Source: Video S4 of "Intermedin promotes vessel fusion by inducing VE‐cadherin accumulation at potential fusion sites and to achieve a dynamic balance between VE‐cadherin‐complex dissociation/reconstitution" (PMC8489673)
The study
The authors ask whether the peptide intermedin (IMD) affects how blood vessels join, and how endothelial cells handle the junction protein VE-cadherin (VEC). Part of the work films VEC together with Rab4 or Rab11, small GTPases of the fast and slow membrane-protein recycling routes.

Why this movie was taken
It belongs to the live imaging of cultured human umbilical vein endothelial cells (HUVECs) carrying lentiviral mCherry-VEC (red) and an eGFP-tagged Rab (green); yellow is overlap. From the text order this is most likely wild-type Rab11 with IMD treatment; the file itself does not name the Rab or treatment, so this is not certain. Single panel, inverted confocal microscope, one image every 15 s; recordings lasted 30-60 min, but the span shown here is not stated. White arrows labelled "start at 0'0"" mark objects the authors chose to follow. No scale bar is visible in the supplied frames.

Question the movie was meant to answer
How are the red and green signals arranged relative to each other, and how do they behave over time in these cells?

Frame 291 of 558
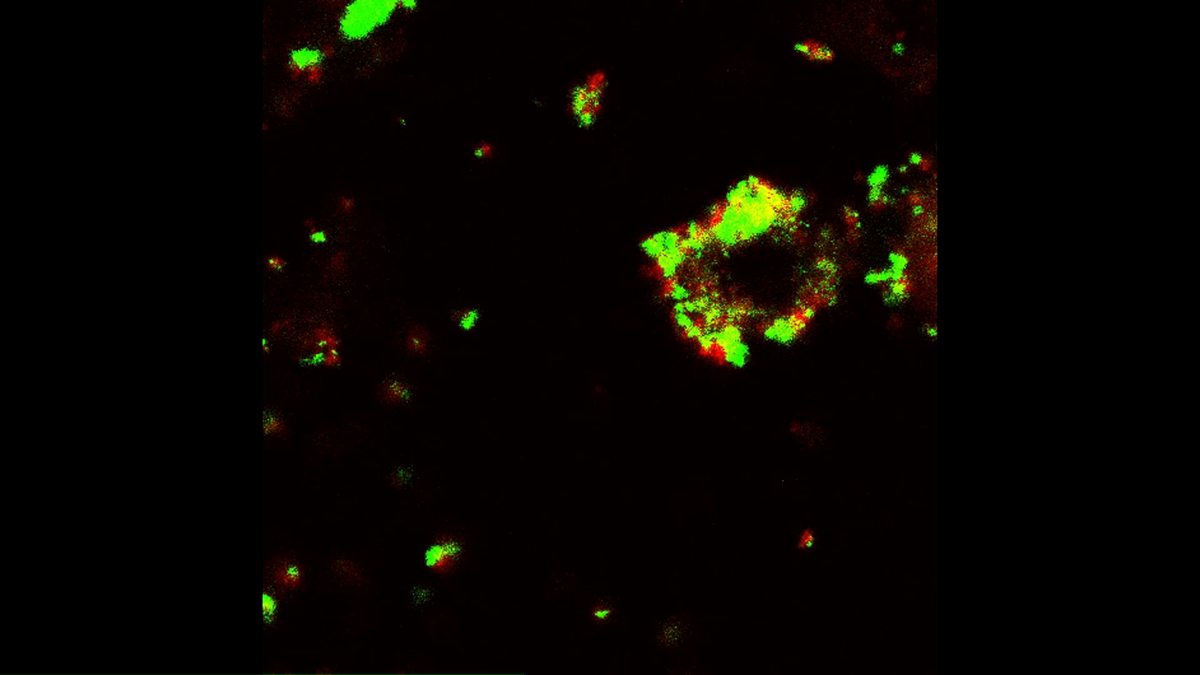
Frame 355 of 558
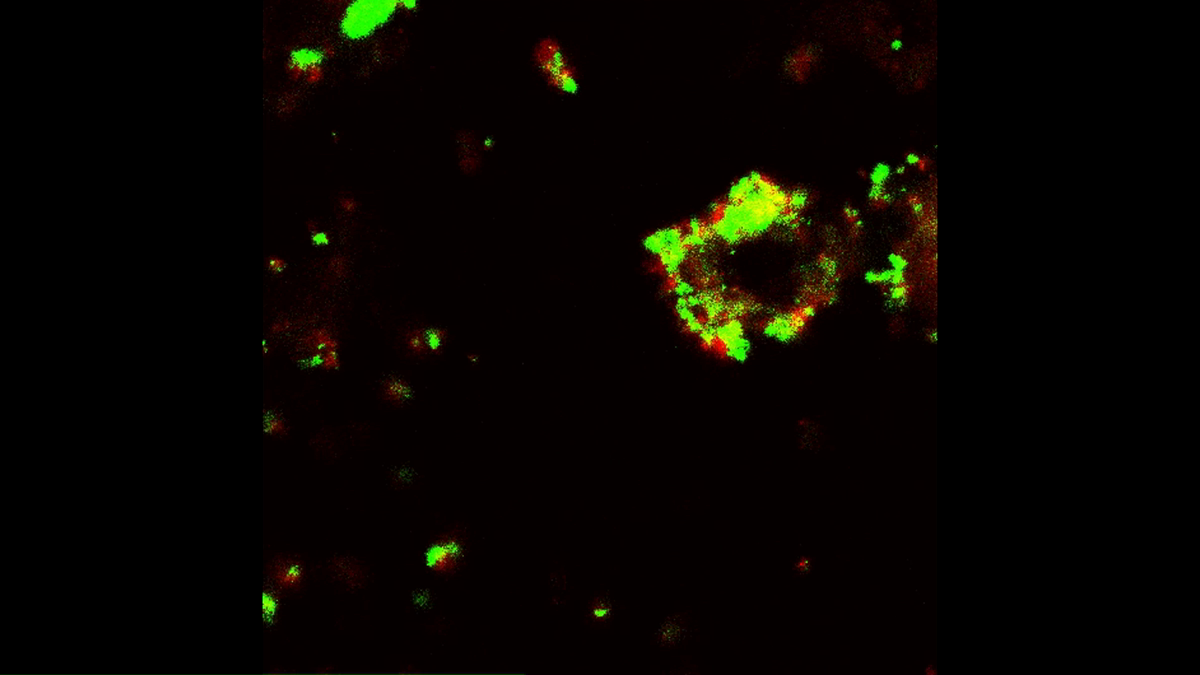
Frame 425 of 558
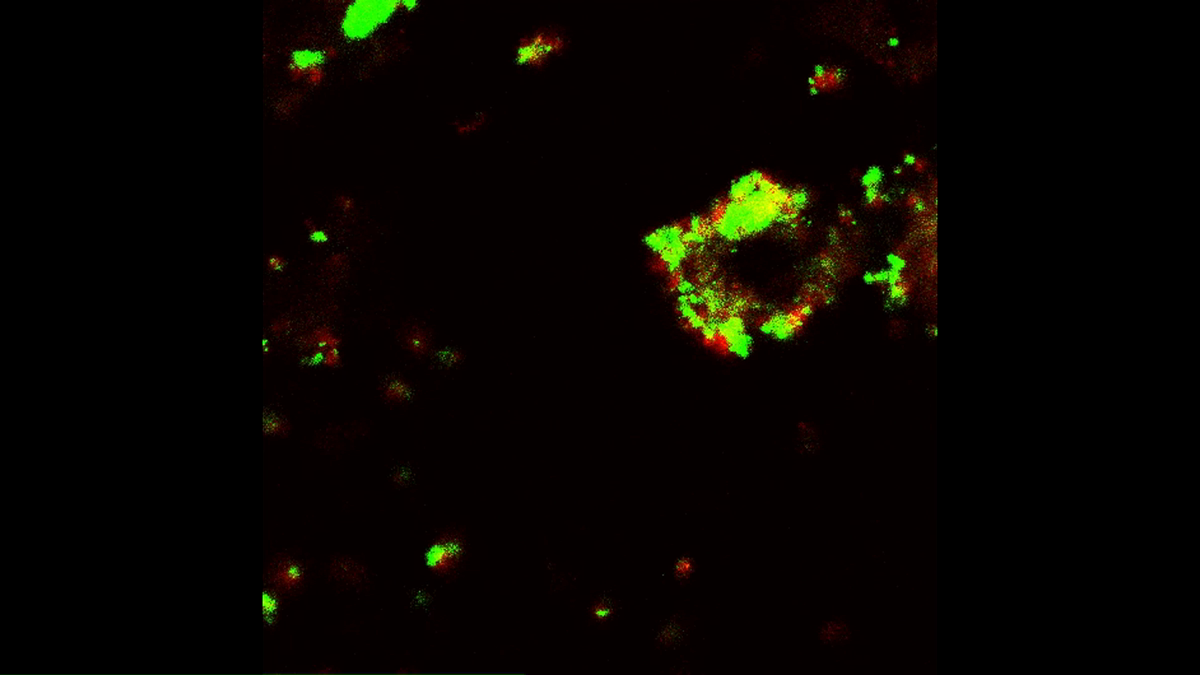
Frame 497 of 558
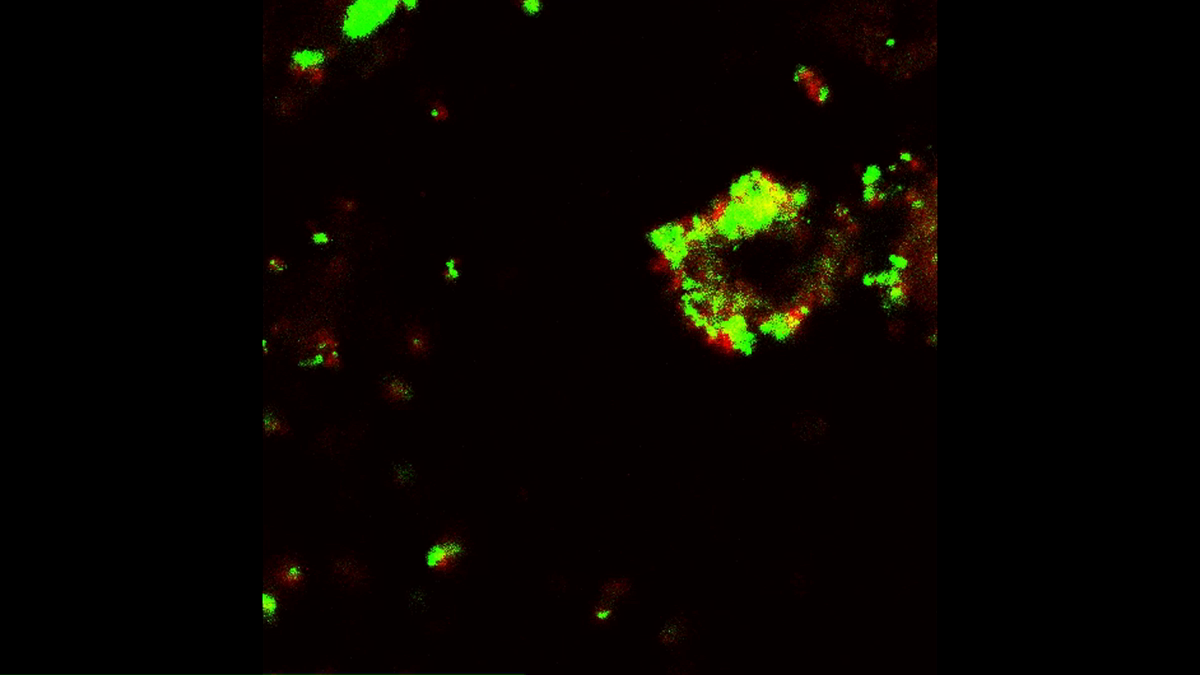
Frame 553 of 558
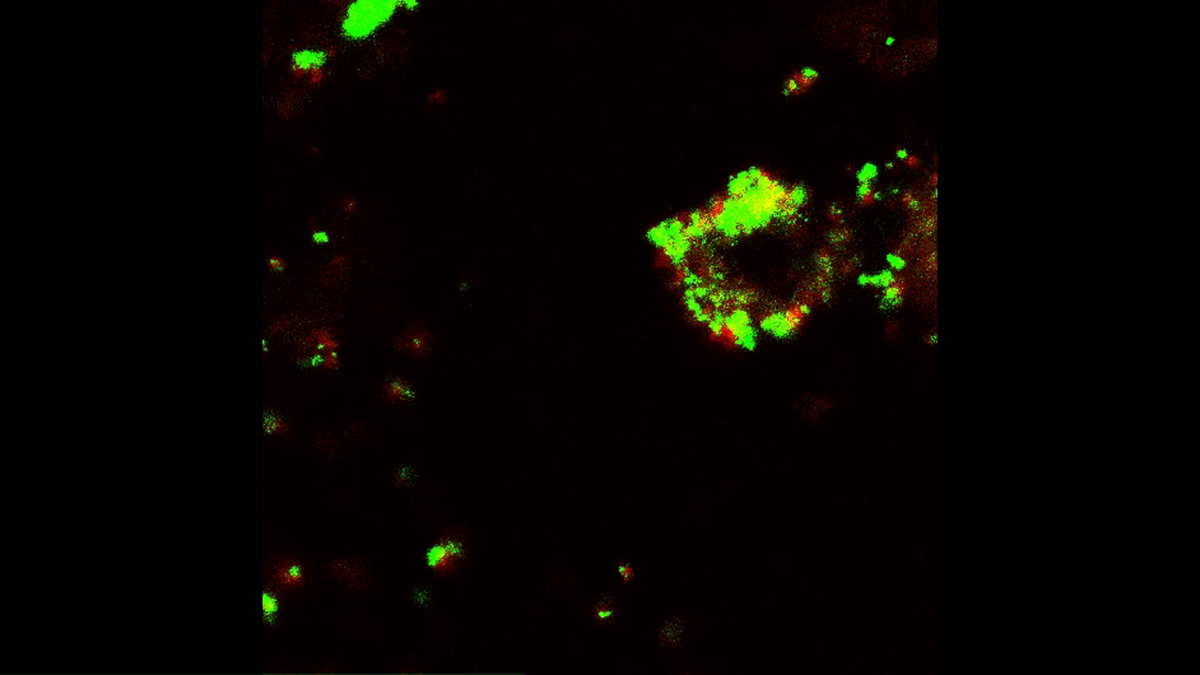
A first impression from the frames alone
Two independent carriers stop and patrol along the same invisible border. Seen: the VEC-rich body that left the elongated cluster and the separate Rab-rich carrier both travel away from the ring. They then stop progressing and shuttle back and forth in a similar band, about one ring width from the pool. Neither is seen to pass clearly into the zone of stationary spots beyond. Known: a VEC recycling carrier should eventually reach the plasma membrane, and junctional cortex can capture or stall endosomes. Inference: the band may be the unlabelled margin of this cell, or a cortical actin or microtubule boundary where carriers search or tether before delivery. If so, the still spots beyond it would belong to another cell or to the dish. This would turn apparently aimless reversals into behaviour at a border. The notes treat each carrier separately.

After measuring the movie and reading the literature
One carrier stalls; no shared border shown
Two glowing bodies slow down at about the same distance left of a bright cell region, but only one of them stalls more than chance drifting would give, and smaller particles are seen beyond the spot, so a border shared by both is not supported.

The test that would settle a border, a label for the cell edge or cytoskeleton, is absent from this movie, so cause is untested. What can be tested is whether two carriers stall together.

The movie shows HUVECs with red VE-cadherin and green Rab11 under intermedin; Figure 7D shows the same field. After removing repeated and label-only frames, 75 time points remain and static spots hardly drift. The green carrier moves left for five minutes and then has no net x motion for eleven, near x=202. The red body slows near x=207. That overlap is real: 2 of 2 bodies. For a specified pair, such a match has a 0.015 chance under uniform placement, though 0.15 for any pair of five.

Only 1 of the 2 stalls more than chance allows. Shuffling each track's own steps, green's change of speed gives p=0.002 and its narrow range p=0.013; red gives p=0.18 for both. None of the other three tracked bodies is significant. So my earlier argument from stalls elsewhere is withdrawn, but so is the support for red.

Three more results go against a shared border. Turning points spread over 30-55 px, and red keeps creeping left. Faint particles are detected beyond the band, in 5 and 25 time points in two boxes, against none in two empty boxes; two probable crossings are visible, with identity across gaps inferred. Averaged red shows no line in the band, although the left haze is detected; clipping weakens this.

The motion is mostly a walk with little step memory (4 of 5 bodies) and a leftward bias (5 of 5); the cluster keeps some memory in y. In these five bodies the larger ones move less, and the cluster tumbles. Effective viscosity is far below published intracellular values, which suggests loose fragments or active stirring, but this is inference. Motor runs faster than 15 s, as the paper's knockdowns favour, remain possible. One common flow is not shown.

By eye, 0 of 4 other movies show a lined-up stall; wandering bodies are in 4 of 4.

The paper reports long-range and Brownian vesicles and travel to the cell border, not stall positions. The nearest known result is tethering of Rab11a endosomes by myosin-Vb. What remains is one green carrier held beside a neighbouring hazy region, for an unknown reason.

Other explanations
1) One border stalling both carriers (first reader): about 0.06. For: x means 202 and 207; green p=0.002. Against: red p=0.18, particles detected beyond the band, no line or step in averaged red within the band (40th percentile at the display floor of 5.0; the left haze, 5.1-16.6, is detected as positive control). Clipping weakens that negative. Static spots block free-crossing particles nowhere that was tested.
2) Green alone obstructed by, or captured at, the flank of the left hazy region or the static spot at (165,343): about 0.3. For: significant stall; in y 200-330 red haze ends near x=180, where green turns; Against: one body, later moves up along y, small particles are detected further left in the same rows.
3) Motor-driven carriers reversing within one unlabelled cell: about 0.3, compatible with no border. For: the paper's knockdown and dominant-negative results. Against: little step memory at 15 s, tumbling, 2-6 um sizes; faster runs cannot be excluded.
4) Loose fragments over or between cells: about 0.35, overlapping with 2; inferred from size, tumbling and D.
5) Stage drift, repeated frames: excluded as the cause. Focus change: red fades at times, so axial motion is likely.

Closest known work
PMC2533098 (opened, nearest for the idea): myosin-Vb tethers Rab11a-positive peripheral endosomes to cortical actin in HeLa cells. Same: Rab11 carriers retained at the periphery. Differs: defined endosomes and motor perturbation; here no edge, no perturbation, one stalling body. PMC8489673 (source, opened): same movie, mobile and Brownian vesicles, no border. PMC10939199 (opened): random active diffusion of early endosomes. PMC4728338 (opened): intracellular viscosity. PMC8110786 (opened): VE-cadherin recycling compartment at asymmetric junctions in HUVECs. PMC6510885 and PMC3800816: search listing only. What is left as new: nothing established; only one unexplained stall.

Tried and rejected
Automatic tracks that jumped to the cluster (red) or to a static spot (upper-right) were redone with masks. The first stall windows were chosen by hand; replaced by change-point and all-window tests. These withdrew my earlier statement that stalls occur elsewhere: those at x 564, 567 and 381 are not significant and cannot serve as firm counterexamples. Common flow by step correlation: not supported. Long automatic links of faint particles were not used. Hidden edge in averages: none found, limited by clipping.

